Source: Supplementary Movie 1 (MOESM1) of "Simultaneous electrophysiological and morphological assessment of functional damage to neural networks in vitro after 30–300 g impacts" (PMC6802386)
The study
The authors grow mouse embryonic frontal cortex cells (neurons on a glial carpet) on transparent microelectrode arrays. They hit the recording chamber with a ballistic pendulum, giving a brief tangential acceleration, and follow electrical activity and cell morphology before and after.

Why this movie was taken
It belongs to the morphological experiments, in which selected neurons were followed by time-lapse phase contrast microscopy. No fluorescent marker is used, so colours are not reporters. A title card gives the impact as 300 g; the number of impacts is not stated. The movie ends with a six-panel summary of stills of one field: a-c before impact (t = -345, -118, -18 min), d-f after (t = +6, +292, +372 min), with impact at t = 0. Red arrows presumably mark the nucleolus, the paper's reference point; ovals with a blue dot in d-f are added drawings. The paper's best-documented time-lapse series used 10 min intervals; whether this one did is not stated. No scale is given.

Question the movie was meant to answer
What, if anything, changes inside a neuron after the impact compared with before, and when?

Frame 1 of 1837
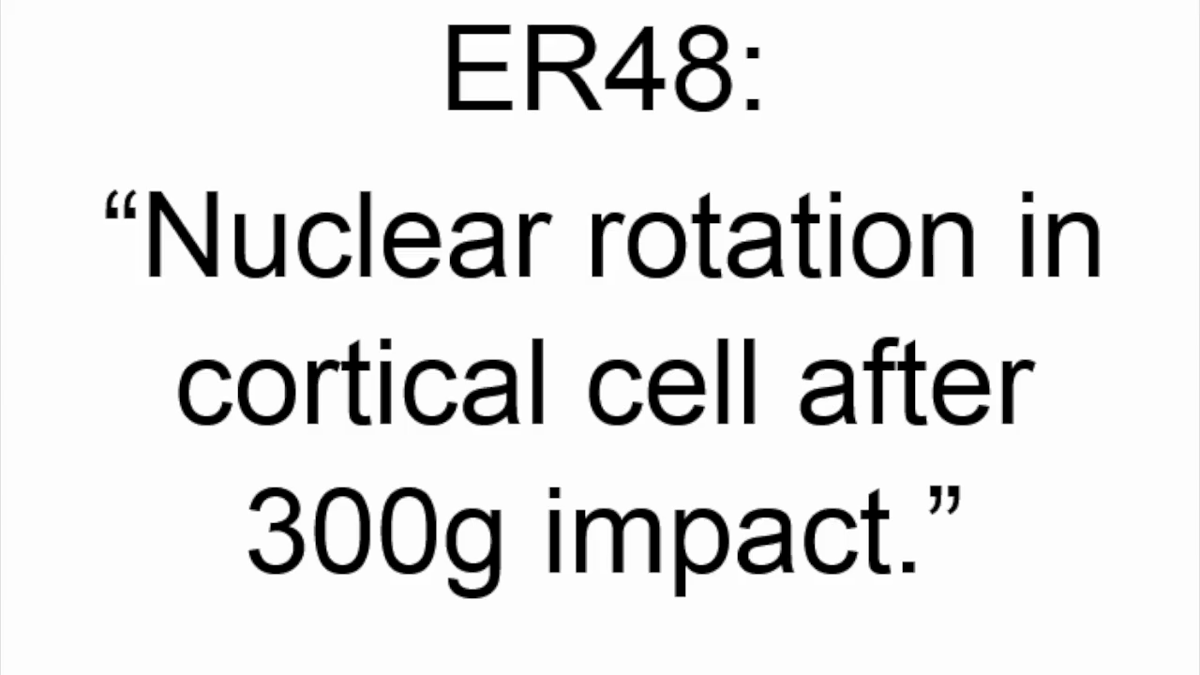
The system is a network of mouse embryonic frontal cortex neurons growing on a carpet of glia, where each neuron's soma holds a large, pale nucleus with one or a few prominent nucleoli, the sites of ribosome production. In unlabelled phase contrast, nucleoli stand out because they are dense, so an off-centre nucleolus can serve as a landmark for the nucleus's orientation.

In other cells, LINC complexes (nesprins and SUN proteins) span the nuclear envelope and couple the lamina to actin, microtubules and the motors dynein and kinesin. Balanced pulling and anchoring hold the nucleus in place, while unbalanced motor forces can turn it, and nuclear rotation is known in unhurt cultured neurons too. The baseline before impact therefore matters as much as the response.

The experiment asks whether a brief 300 g tangential acceleration disturbs that balance. A passive jolt should displace the nucleus at once, whereas turning that continues over hours would suggest active motors working against altered anchorage, probably after cytoskeletal or signalling changes. Nucleolar movement alone could also reflect drift within the nucleus or tilting of the soma.

No cell is visible yet: the title card states the authors' conclusion, rotation after impact, so the neuron's resting state remains to be seen.

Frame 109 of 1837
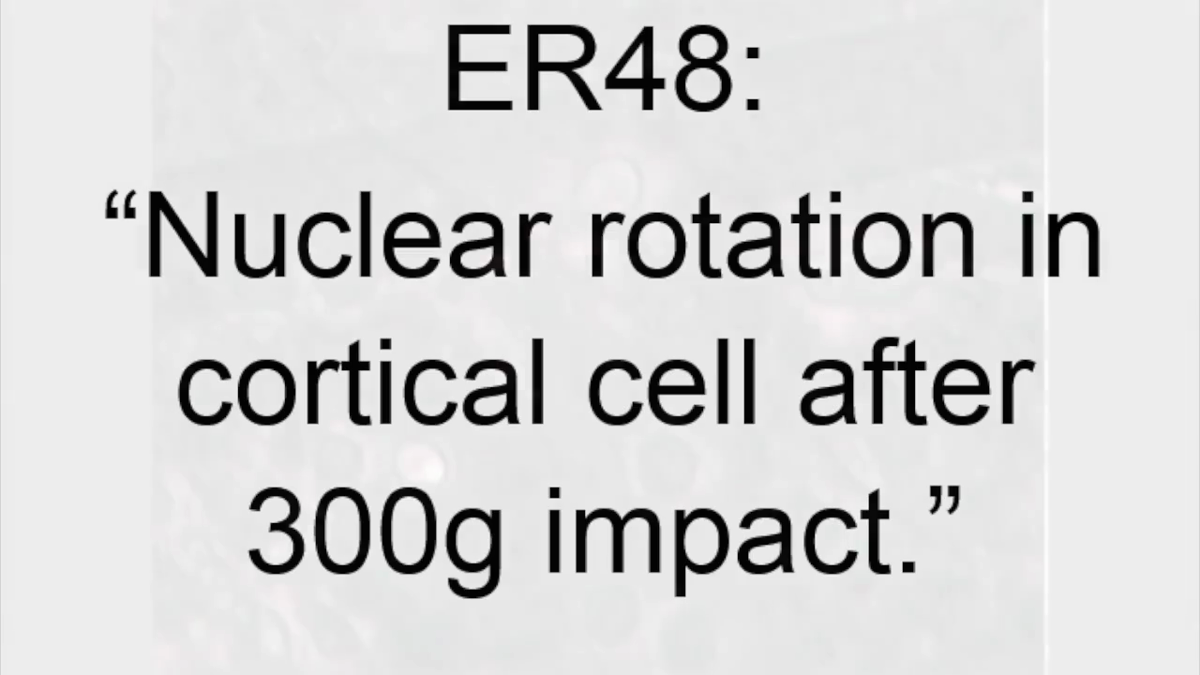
The culture comes into view for the first time, but no cellular event can be read yet, because the field is only fading in beneath the title. Faint rounded outlines, one of them near the centre, are probably neuronal somata or their large nuclei, lying in a mostly low-contrast layer that fits the flat glial carpet. Flat, well-spread cells shift the phase of light only slightly, whereas thicker, rounded bodies stand out. The few small bright bodies could therefore be rounded or dying cells, or vesicles, sitting above the carpet.

No nucleolus can be made out inside any outline, so the nucleus has no readable orientation and the baseline is still missing. The change since the title card is an editing fade, so it says nothing about rotation, or about whether the impact has happened.

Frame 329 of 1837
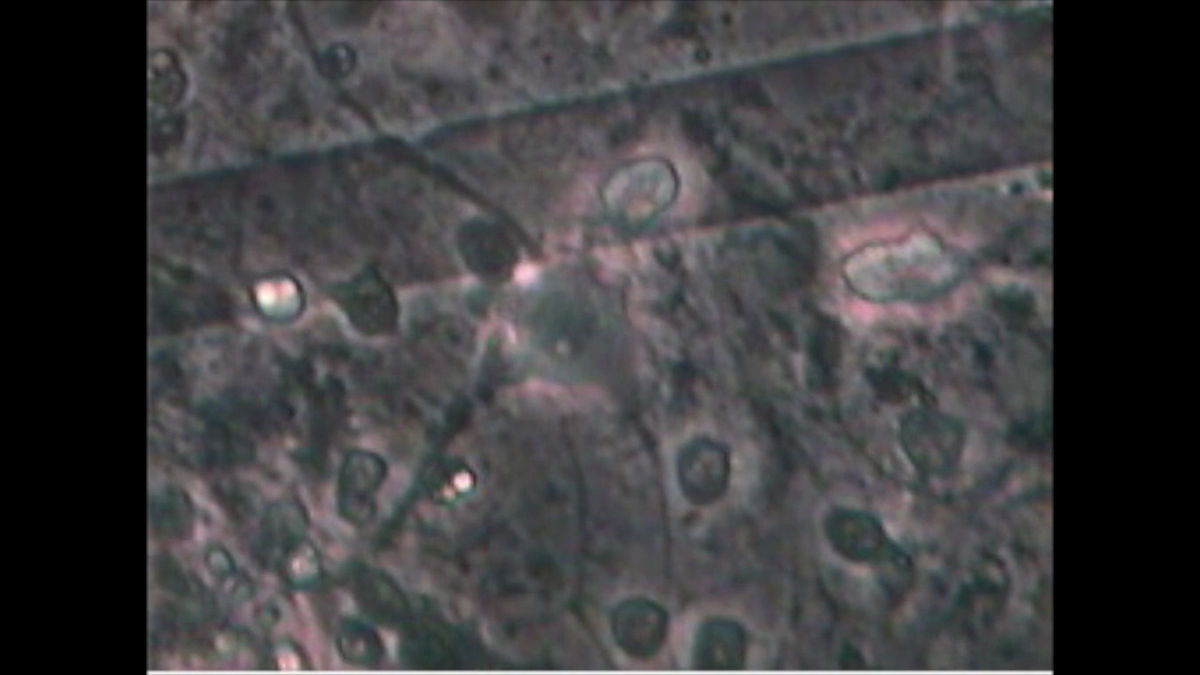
The large central neuron, probably the one being followed, holds its shape and nuclear position through the pre-impact stills captioned about 300 and 118 minutes, giving the first baseline. Its broad soma sends several processes across the glial carpet and over the edge of a straight band, probably a transparent electrode track. A small phase-bright spot, probably the nucleolus, stays in the half of the nucleus away from the band, shifting no more than about a tenth of the nuclear width against the soma's own corner. The captions say "no movement", which this supports, so pulls and anchorage are probably balanced, though a small turn or tilt would be hard to see.

The neighbours change far more. A large bright rounded cell beside one of the neuron's processes is replaced by a few small bright beads by 118 minutes before impact, and one of two dark cells near the band edge becomes bright and rounded. Probably these cells are detaching or dying, with no impact needed. The remaining dark cell shifts slightly and changes outline, fitting ordinary motility.

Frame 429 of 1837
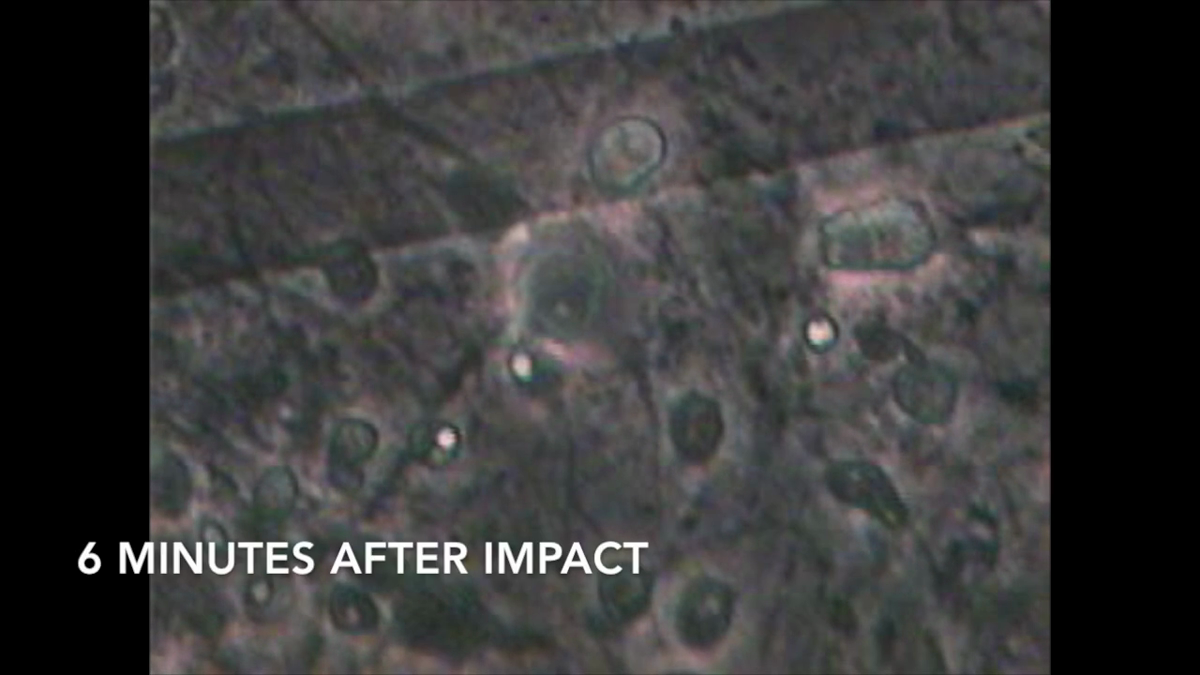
The central neuron has come through the impact attached and intact, and its nucleus shows no clear turn at 6 minutes. Its soma still sits against the band edge among the same neighbours, and the nucleolus remains in the half of the nucleus away from the band, much as it was 18 minutes before impact, when the caption again reports no movement. The whole field has shifted, probably from remounting, so only positions relative to neighbours count. A large passive jolt of the nucleus therefore looks unlikely, but a small turn, or one that was reversed, could be missed because the impact itself is not shown.

Loosely held material behaved differently: the bright body beside the small dark cell is gone, and bright bodies now lie against the neuron's soma and near the angular cell. These are probably dead cells or debris moved by fluid or handling, while adhesions held the spread cells. The nuclear rim looks sharper and the angular cell's outline has changed, though a focus difference could contribute to both.

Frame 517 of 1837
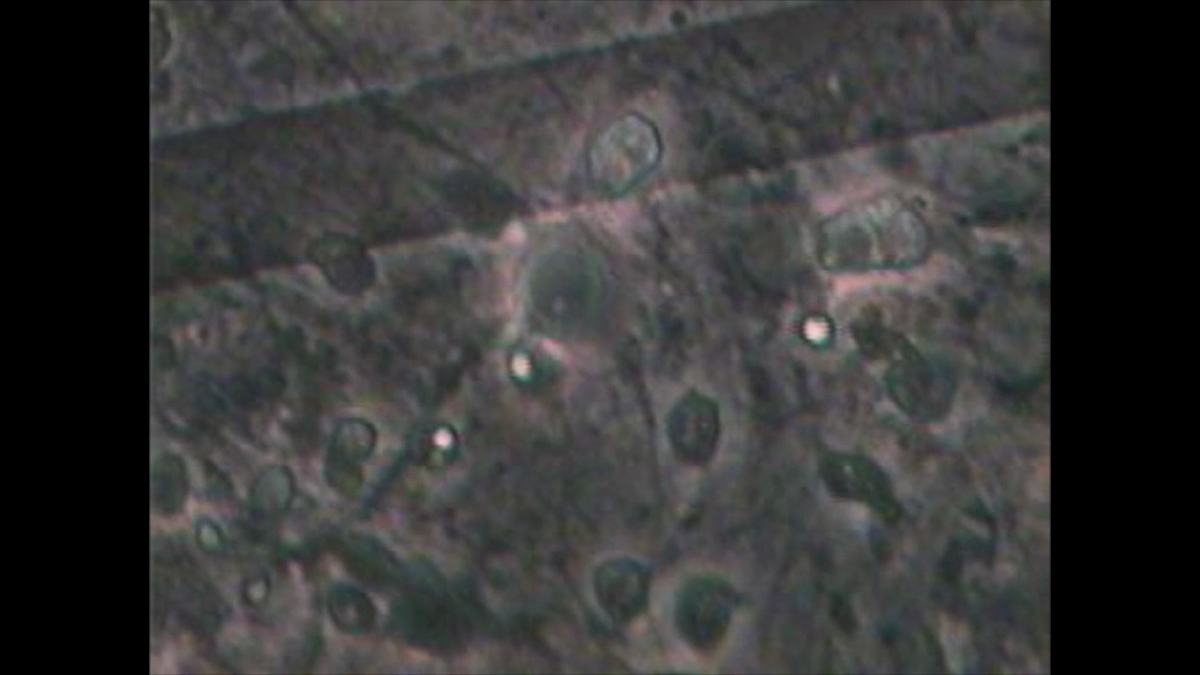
The central neuron still shows no readable nuclear rotation in the earliest phase after impact. Its nucleolus, now fainter, remains in the half of the nucleus away from the band, and its soma keeps its place against the band edge. The movie holds the 6-minute still for most of this interval, so only its last part shows new behaviour, with no clock to date it. If rotation follows, it did not begin as an obvious immediate swing, which leaves room for slower, motor-driven turning.

Neighbouring cells are more active. The angular cell's outline becomes more lobed, the oval body beside the neuron changes from nearly round to more elongated, and the small dark cell near the angular cell stretches along its neighbour. Actomyosin remodelling and adhesion turnover probably drive these changes, but similar motility before impact means they need not be an injury response. The nuclear rim has softened again, so its earlier sharpness was probably a matter of focus rather than a change in the nuclear envelope.

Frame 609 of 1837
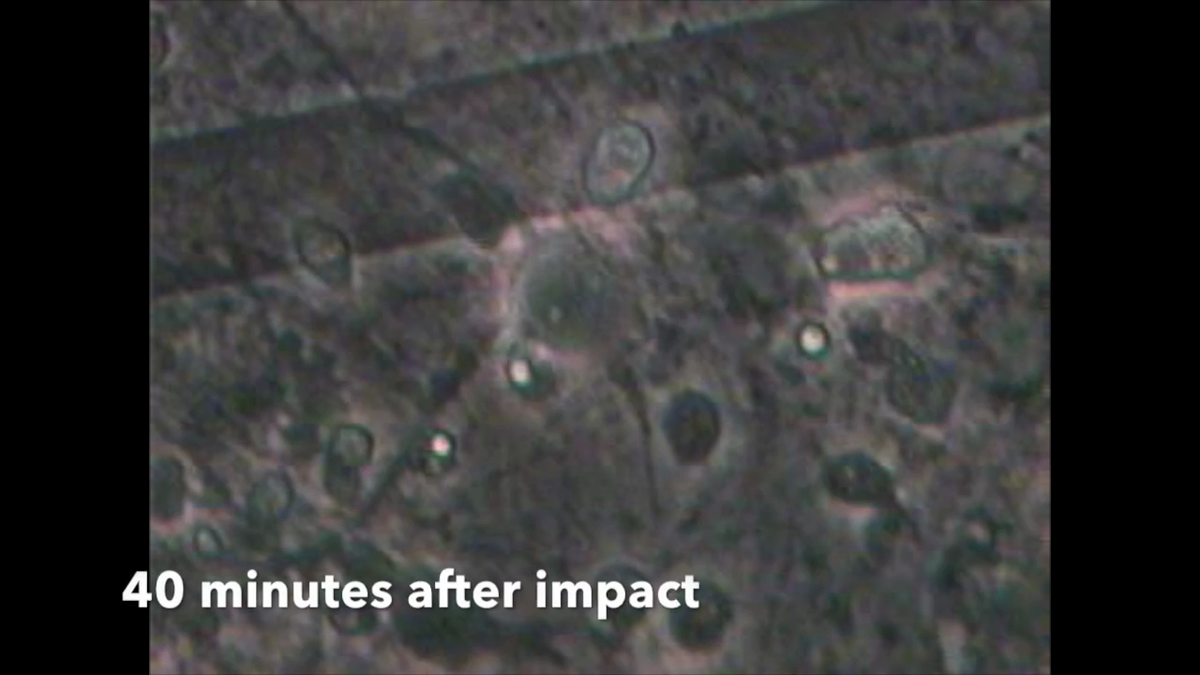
The central neuron still holds its nucleus without a readable turn at 40 minutes after impact. Its nucleolus, now easier to see, remains in the half of the nucleus away from the band, and the soma keeps its place against the band edge once a slight shift of the whole field is discounted. Nuclear tethers and motor pulls therefore seem balanced at this stage, although a small turn or one about a tilted axis could escape notice. This further weakens the idea of a lasting passive displacement.

The new caption dates the neighbours' changes in the previous note to 20 minutes or earlier. By 40 minutes, a small cell straddling the band edge has moved farther onto the band and become paler and more oval, while the spindle-shaped cell below the angular cell has drawn into a rounder body with a trailing tail. Both probably reflect continuing cortical contraction and adhesion turnover, though softer focus contributes to the paler look.

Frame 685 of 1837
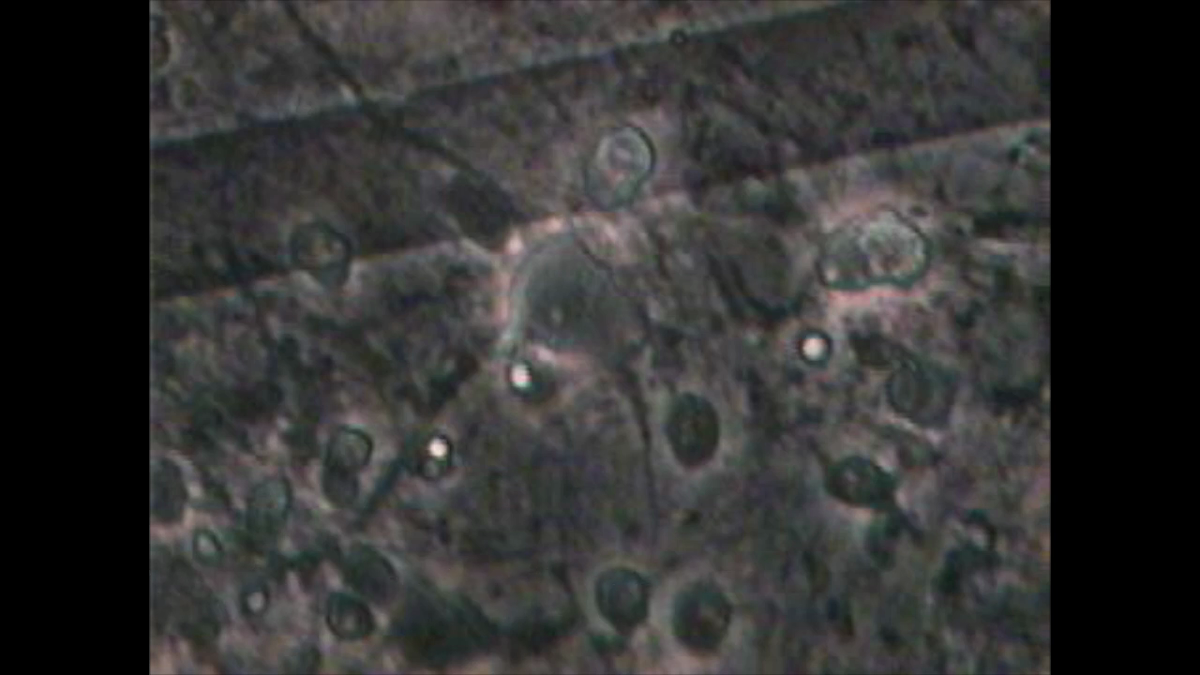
The central neuron still keeps its nuclear orientation 60 minutes after impact. Its nucleolus remains in the half of the nucleus away from the band, and the soma stays against the band edge, allowing for a few pixels of field drift. Anchorage and motor forces on this nucleus therefore appear balanced through the first hour, within the limits of one landmark in a flat projection. Any later rotation would need a delayed cause, such as gradual loosening of tethers or altered motor activity, rather than elastic recoil, which should be over within seconds to minutes.

The neighbours keep remodelling. The angular cell now shows two clearer lobes, and the oval body beside the neuron looks pinched into a rounder upper part and a smaller lower one. Local cortical contraction or blebbing could do this, or two overlapping bodies may simply be better resolved, since the whole field is sharper. That sharpness also explains the neuron's crisper margin, so it is not evidence of swelling or injury.

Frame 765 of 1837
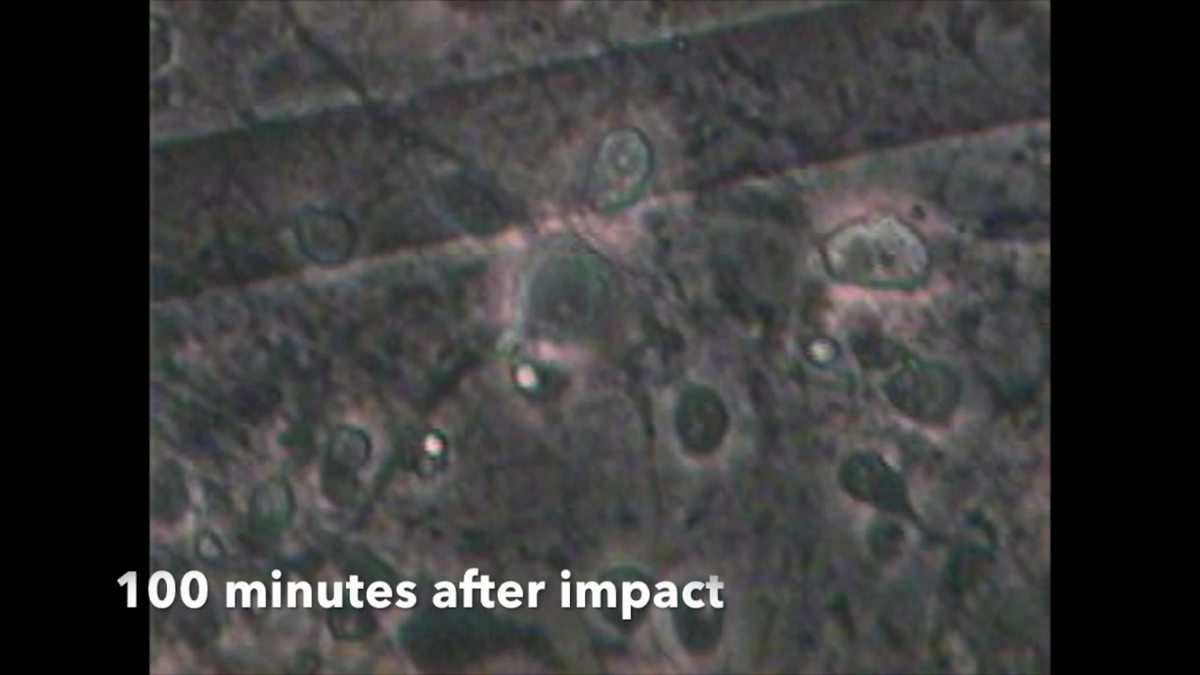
The central neuron's nucleolus may be starting to move by 100 minutes after impact. It still lies in the half of the nucleus away from the band, but sits about a tenth of the nuclear width nearer the nucleus's middle than at 60 minutes. That is only slightly more than fixed parts of the soma appear to wander between stills, so it could be measurement error or a small tilt. If it is real, nuclear anchorage and motor pulls held for roughly the first hour and have only now begun to lose balance, far too late for elastic recoil. The nuclear outline reads as a clearer round profile, probably because the focal plane differs.

Neighbouring cells remain the more mobile part of the culture. The spindle-shaped cell below the angular cell has a compact teardrop body with a thinner, clearer tail, probably from cortical contraction while the tail stays attached. The angular cell loses its two distinct lobes and regains a domed outline, and the oval body beside the neuron again looks like one smooth oval, so its pinching at 60 minutes was transient or partly a focus effect.

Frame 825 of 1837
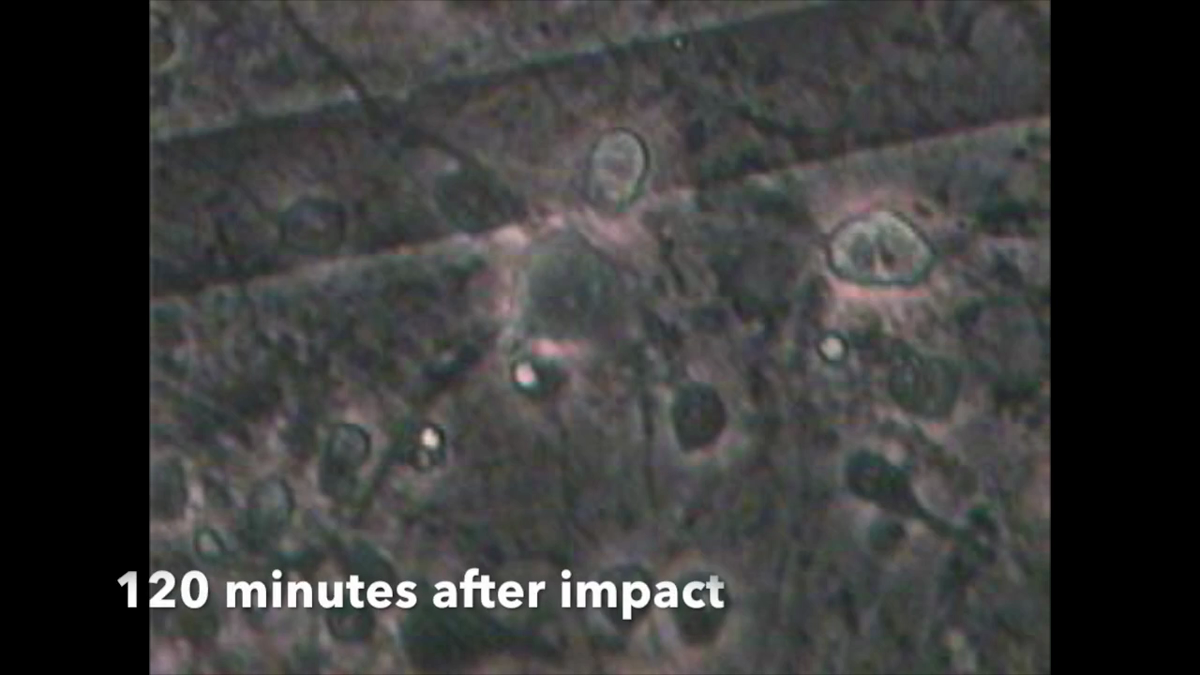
The central neuron's nucleolus is now moving inside an anchored cell. By 120 minutes it is faint, but it can still be followed as a small phase-bright spot about a quarter of the nuclear width from where it lay at 60 minutes, nearer the nucleus's middle and toward the angular cell's side. The soma edge keeps its place and the bright body at its far side moves much less, so field drift does not explain the shift. The displacement builds over tens of minutes, which fits slow cytoskeletal motors better than a passive jolt. In mouse cerebellar granule neurons kinesin-1 turns the nucleus while dynein dominates its forward pull, and losing their shared adaptor Nesprin-2 reduces rotation (PMC11310688). Whether those motors act here is a guess, and a tilt or drift of the nucleolus within the nucleus would look similar.

The neighbours continue to remodel between these two stills. The teardrop cell has a longer body and a thicker tail, so its compact shape at 100 minutes was not a lasting retraction. The dark cell between the neuron and the teardrop cell becomes more angular, and the oval body loses its tapered lower end.

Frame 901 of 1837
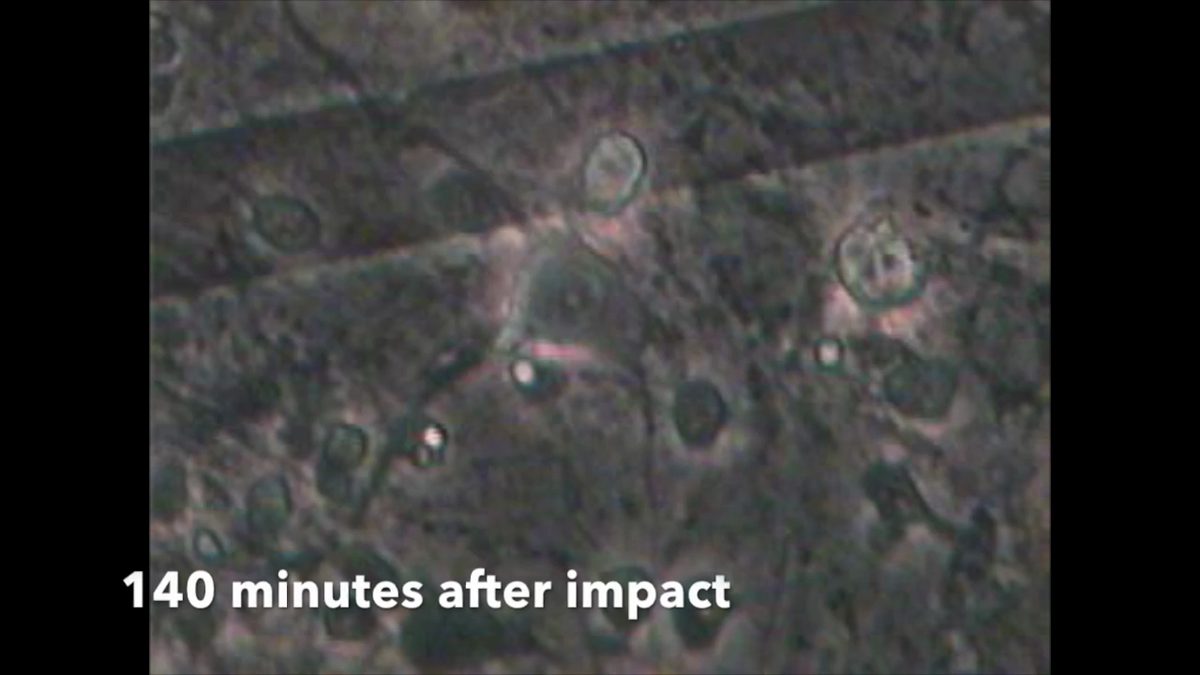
The central neuron's nucleolus has travelled to near the middle of the nucleus by 140 minutes, about a third of the nuclear width from its position at 60 minutes, and lies slightly toward the angular cell. The soma stays against the band edge, so adhesions hold while the nucleus or its contents move. The steady advance from one still to the next favours real motion over a focus effect. The route matters: a nucleus spinning flat about its own centre would carry the nucleolus round at a constant distance, so passing near the middle suggests a tilted axis, an off-centre pivot, or movement of the nucleolus within the nucleus.

The angular cell changes most among the neighbours: its broad dome becomes a narrower, rounder body with a knobbly margin facing the band. Cortical contraction with partial loss of adhesion, perhaps with blebbing, probably drives this. Its earlier shape changes argue against assuming injury or death. The small cell on the band has shifted along it, away from the neuron, while the teardrop cell's body has narrowed, consistent with continued cytoskeletal remodelling.

